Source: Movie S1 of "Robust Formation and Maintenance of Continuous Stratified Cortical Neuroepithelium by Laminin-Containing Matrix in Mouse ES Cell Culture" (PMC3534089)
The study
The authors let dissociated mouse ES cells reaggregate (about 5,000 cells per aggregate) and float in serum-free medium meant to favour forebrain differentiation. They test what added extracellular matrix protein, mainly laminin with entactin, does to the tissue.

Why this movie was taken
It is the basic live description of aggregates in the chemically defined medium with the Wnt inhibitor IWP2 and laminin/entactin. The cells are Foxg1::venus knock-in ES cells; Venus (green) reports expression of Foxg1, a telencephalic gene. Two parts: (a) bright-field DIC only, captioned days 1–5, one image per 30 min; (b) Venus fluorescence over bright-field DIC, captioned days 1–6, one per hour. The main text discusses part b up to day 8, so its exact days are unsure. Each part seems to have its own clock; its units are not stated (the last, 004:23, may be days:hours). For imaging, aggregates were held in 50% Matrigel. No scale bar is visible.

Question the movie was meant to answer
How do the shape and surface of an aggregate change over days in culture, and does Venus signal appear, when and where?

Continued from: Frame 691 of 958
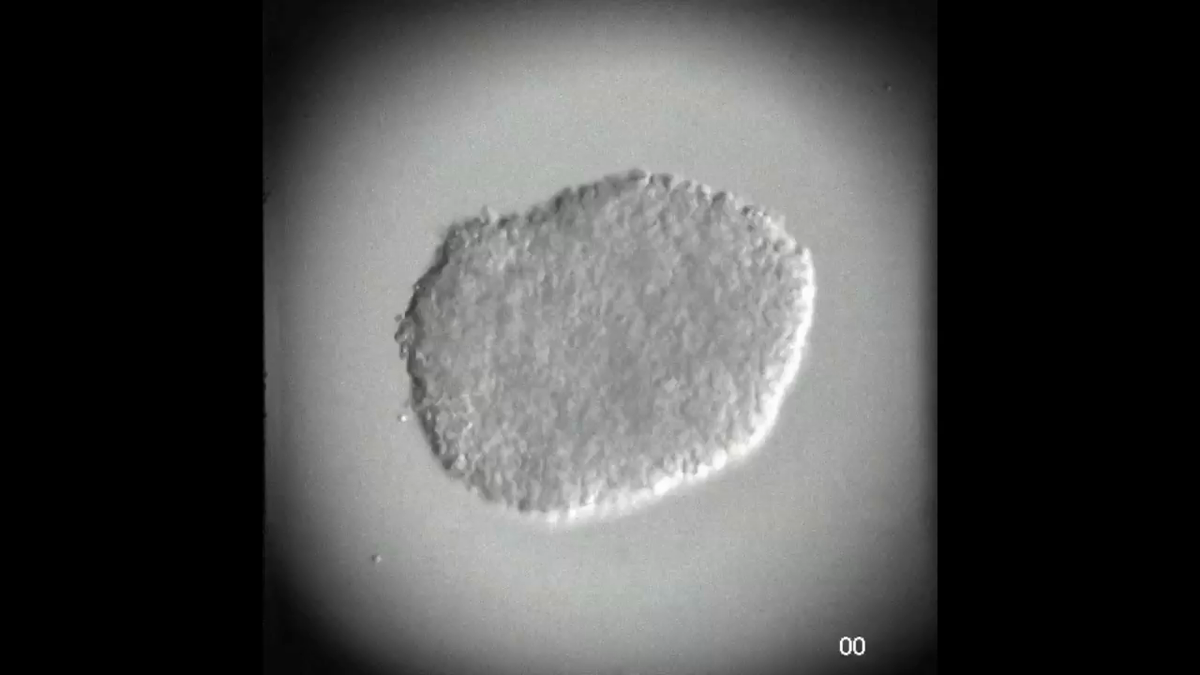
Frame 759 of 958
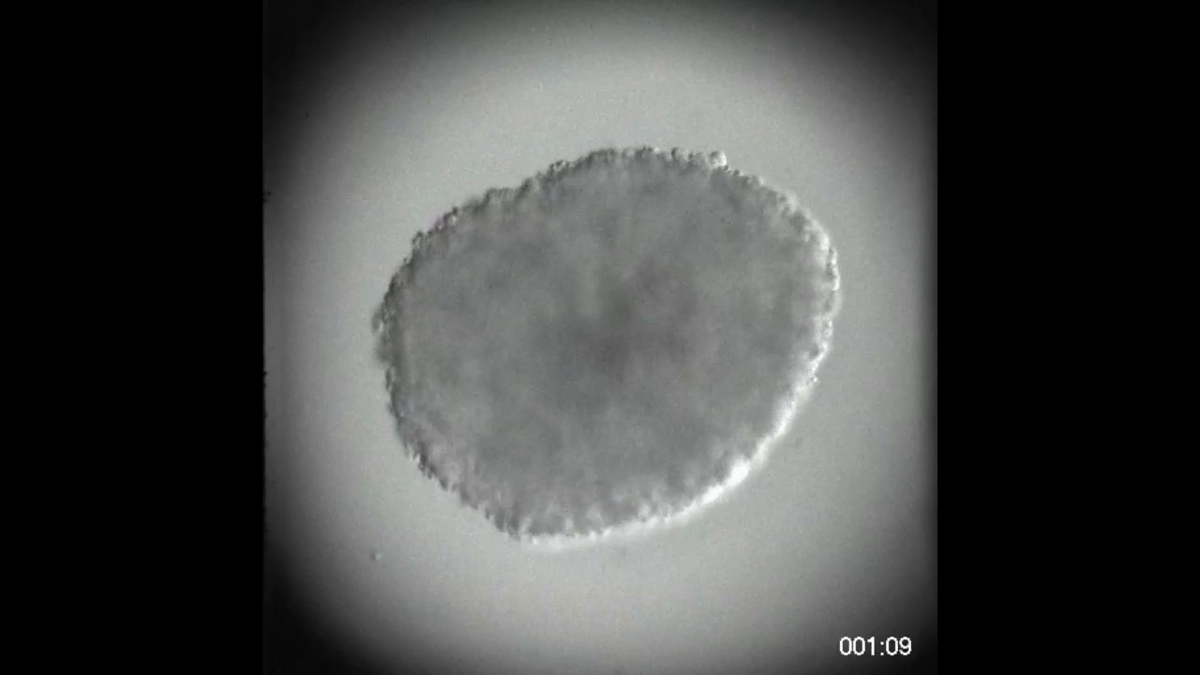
The aggregate is growing steadily and rounding up but remains a solid, unpolarised mass with no detectable Foxg1 expression. If the clock reads days:hours, about 33 hours pass. Its length rises by about 10% and its width by about 13%, roughly a 1.4-fold volume gain if depth grows in proportion. That is well below what unopposed ES-cell division would give, and slower than the first day of part a, so death or tighter packing probably offsets some of it.

The dent sharpens over the first 10 hours or so, then gradually fills until the side is nearly convex. Cell rearrangement under surface tension, helped by local proliferation, could produce this.

Interior cells lose their crisp outlines early, and a diffuse dark centre emerges around 20–22 hours and deepens. The same sequence occurred in part a, so it is probably a reproducible stage, although thickening alone could still explain the darkness. Surface cells still bead the margin, and no inner border is visible. The absence of Venus fits cells that have not yet reached telencephalic identity.

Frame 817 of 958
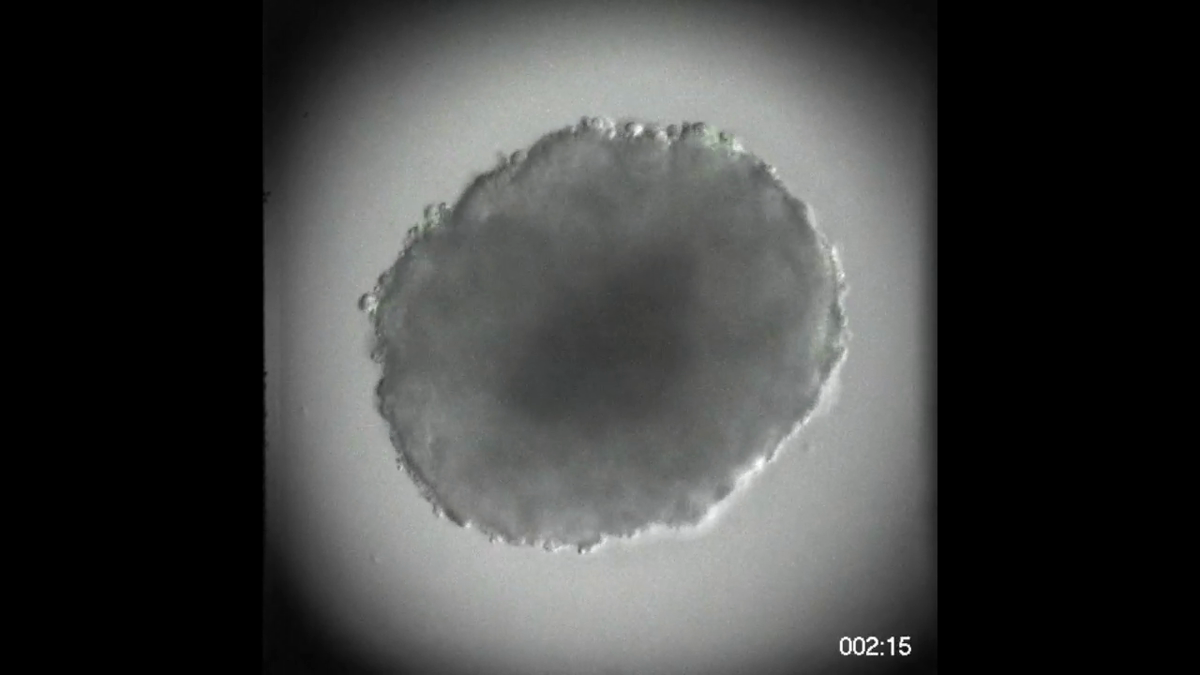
The outer tissue is consolidating while the core grows denser, repeating the sequence of part a. Over about 30 hours the aggregate gains roughly 3–4% along its long axis and 8–9% along its short one. That rounds it further and slows growth to perhaps 1.2-fold in volume, so cell loss and packing now offset more of the division. The core darkens steadily, more than this growth readily explains, which fits compaction or dying cells.

Surface cells are separating into a thinner, more continuous margin and rounded outsiders, which collect in clumps from about 1:18 onward. Tightening junctions probably exclude these cells. No clear inner border yet marks a neuroepithelium.

Very faint signal in the Venus channel first stays above background from about 2:05, at one patch of the margin beside and just beneath these loose clumps; a second patch shows it only intermittently. Flecks before then are no stronger than the background variation of the first day. A few cells could be starting Foxg1, but autofluorescence from dying cells could also look like this, so telencephalic identity remains unproven.

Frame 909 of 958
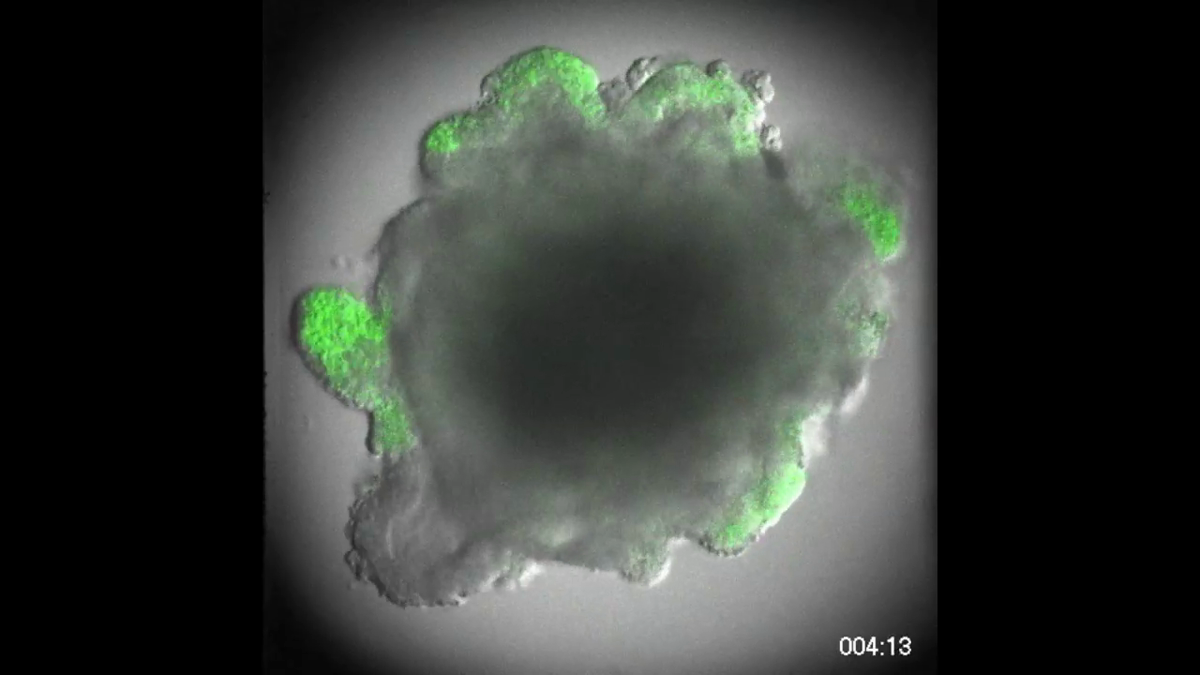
Patches of the outer tissue are now switching on Foxg1 while the outer layer folds outward into buds and the aggregate speeds up its growth. Venus climbs slowly until about 3:04, is distinct at two margin patches and along one flank by 3:08–3:12, then brightens quickly and spreads across several buds by 4:13. On that flank, an inner border becomes visible within hours of the signal, and Venus lies in the band outside it; a second border appears by 3:14 along an unlabelled flank and sharpens by 3:21. Foxg1 expression therefore rises together with visible epithelial organisation, but layering does not require it.

The aggregate's mean diameter rises about 5% in the first 23 hours and about 16% in the next 23, mostly through the buds. Bumps at 3:21 become rounded, partly pinched buds by 4:13, probably because a proliferating epithelium buckles as its area outgrows the core; Foxg1 may help sustain that division. Yet the unlabelled flank also swells into a large lobe without visible Venus, so bulging does not require detectable Foxg1. That lobe could be later to express it or have another regional identity. This patchiness fits uneven local signalling better than simultaneous competence around the layer.

The loose outer cells remain unlabelled while tissue beside them brightens, so the earlier faint marginal signal was more likely early Foxg1 than autofluorescence.

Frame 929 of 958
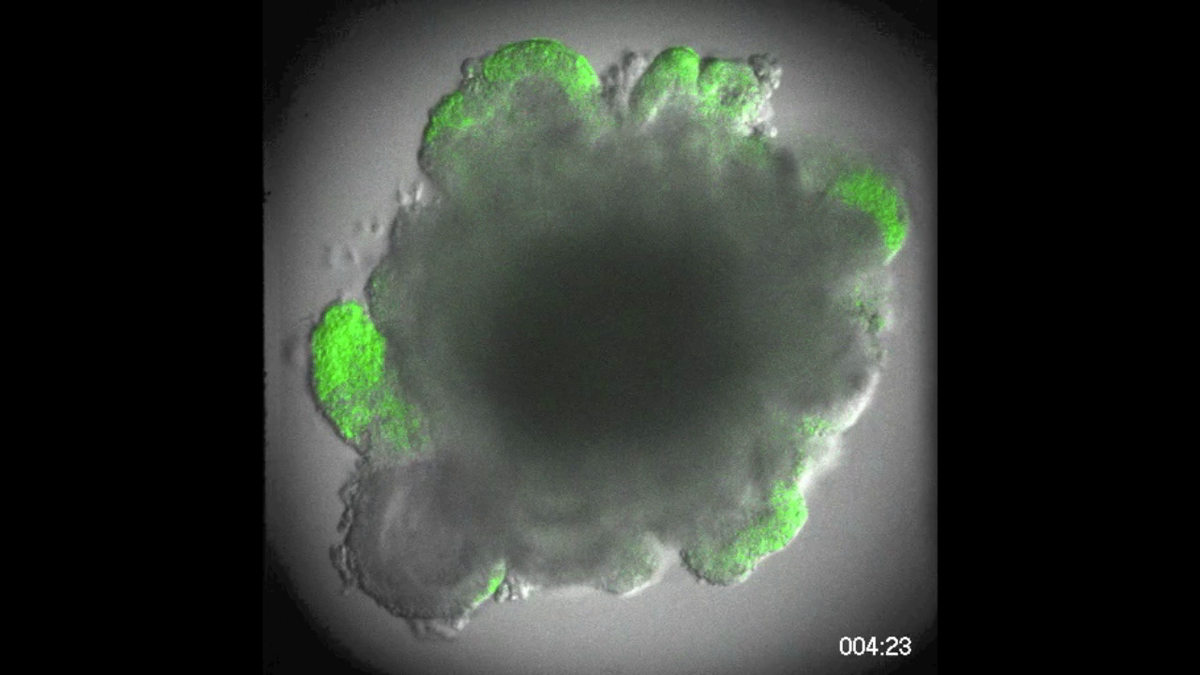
The Foxg1-expressing epithelium keeps folding over these 10 hours while its spread slows. The strongly Venus-positive area had more than doubled in the six hours before; it now widens by only about a quarter, to about 4:19, and then levels off. In one bud, a cleft deepens from about 4:17 until it divides into two Venus-positive lobes, and one of these curls around a dark, Venus-poor pocket that may be an enclosed lumen. Another bud bends into a curved band. Continued division in a laterally confined sheet could cause this buckling, perhaps helped by apical or basal constriction, which DIC cannot resolve. The brightest bud enlarges, and its narrow waist fills in as it settles slightly inward against the aggregate, so its earlier pinched shape was not a step toward detachment.

Two Venus patches on one broad bud merge into a nearly continuous arc, through new expression or tissue movement. The large unlabelled lobe rounds up and, from about 4:17–4:19, gains a small Venus patch at the edge where it meets the aggregate. Some of its cells may be late to express Foxg1, though the neighbouring margin was already faintly positive and could have moved or rotated into view. Most of the lobe stays negative, so Foxg1 remains regional rather than epithelium-wide, and its other identity is still unknown.

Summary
The mouse ES cells turn a disordered, cohesive ball into an epithelium-bound tissue, parts of which acquire a telencephalic reporter. Cell adhesion probably rounds the mass, laminin probably supplies a basal cue, and IWP2 lowers Wnt to favour forebrain fate. None of these roles is tested here, because no control is shown.

In part a (clock as days:hours:minutes), the aggregate grows quickly for about a day (diameter up about 18%), then more slowly (about 11%, then 4% per 25 hours), while its core darkens. By 3:03:29 the margin is thinner and more continuous, with loose cells outside. Over the last 20 hours, growth continues at 4–6% and an inner border emerges, setting off the layer the authors label neuroepithelium.

In part b (probably days:hours), the aggregate repeats the early sequence without detectable Venus through 1:09. Very faint signal persists at one margin patch from about 2:05. By 3:08–3:14 Venus is distinct in several places and inner borders appear on two flanks, one Venus-positive and one not. The outer tissue then bulges into buds and growth speeds up. The strongly positive area spreads until about 4:19 and levels off. By 4:23 several buds are strongly Venus-positive, others weak or negative.

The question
The movie answers this clearly for shape and surface, and partly for Foxg1. The aggregate goes from rough and solid (frames 181, 691) to rounded with a more continuous margin (463), then layered (541), and finally deeply budded (909, 929). Venus is undetectable at first (691, 759), faint at the margin by frame 817, and strong in separate outer patches by 909–929, while most of one large lobe stays negative.

Exact onset is uncertain because the early signal is near background and the starting culture day is not fixed. One optical view per part cannot give the positive fraction. Without conditions lacking laminin or IWP2, and with Matrigel present, it cannot show what caused these changes. Foxg1 is also expressed in the nasal optic cup and optic stalk (PMC5559767), so Venus alone does not prove telencephalon.

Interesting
First, one large lobe has a clear inner border but almost no Venus (909, 929). Its cells may be retinal, more posterior or simply late. That it is mostly negative in view is fairly certain; its identity is not. Longer imaging, then staining for Sox1, Rax, Otx2 and posterior markers, would separate these.

Second, faint Venus at one margin patch from about 2:05 precedes any clear inner border by about a day (817), although on one flank the two appear within hours of each other. Some cells may start Foxg1 before the layer is organised, although DIC could miss early polarity. The patch later brightens continuously, which argues against autofluorescence. Confidence is moderate for early signal, low for the order. Single-cell imaging with a ZO-1 reporter and a Venus-free parental line would test it.

Third, at 4:23 loose cells line the negative lobe and some clefts, while the brightest bud is largely smooth (929). Basement membrane or adhesion may differ locally, or these cells may hinder signalling; crevices could also just trap them. Against a link with Foxg1, large loose clumps also flank the strongly positive two-lobed bud. Confidence is low. Laminin and cleaved caspase-3 staining across several aggregates, plus removal of loose cells, would help.

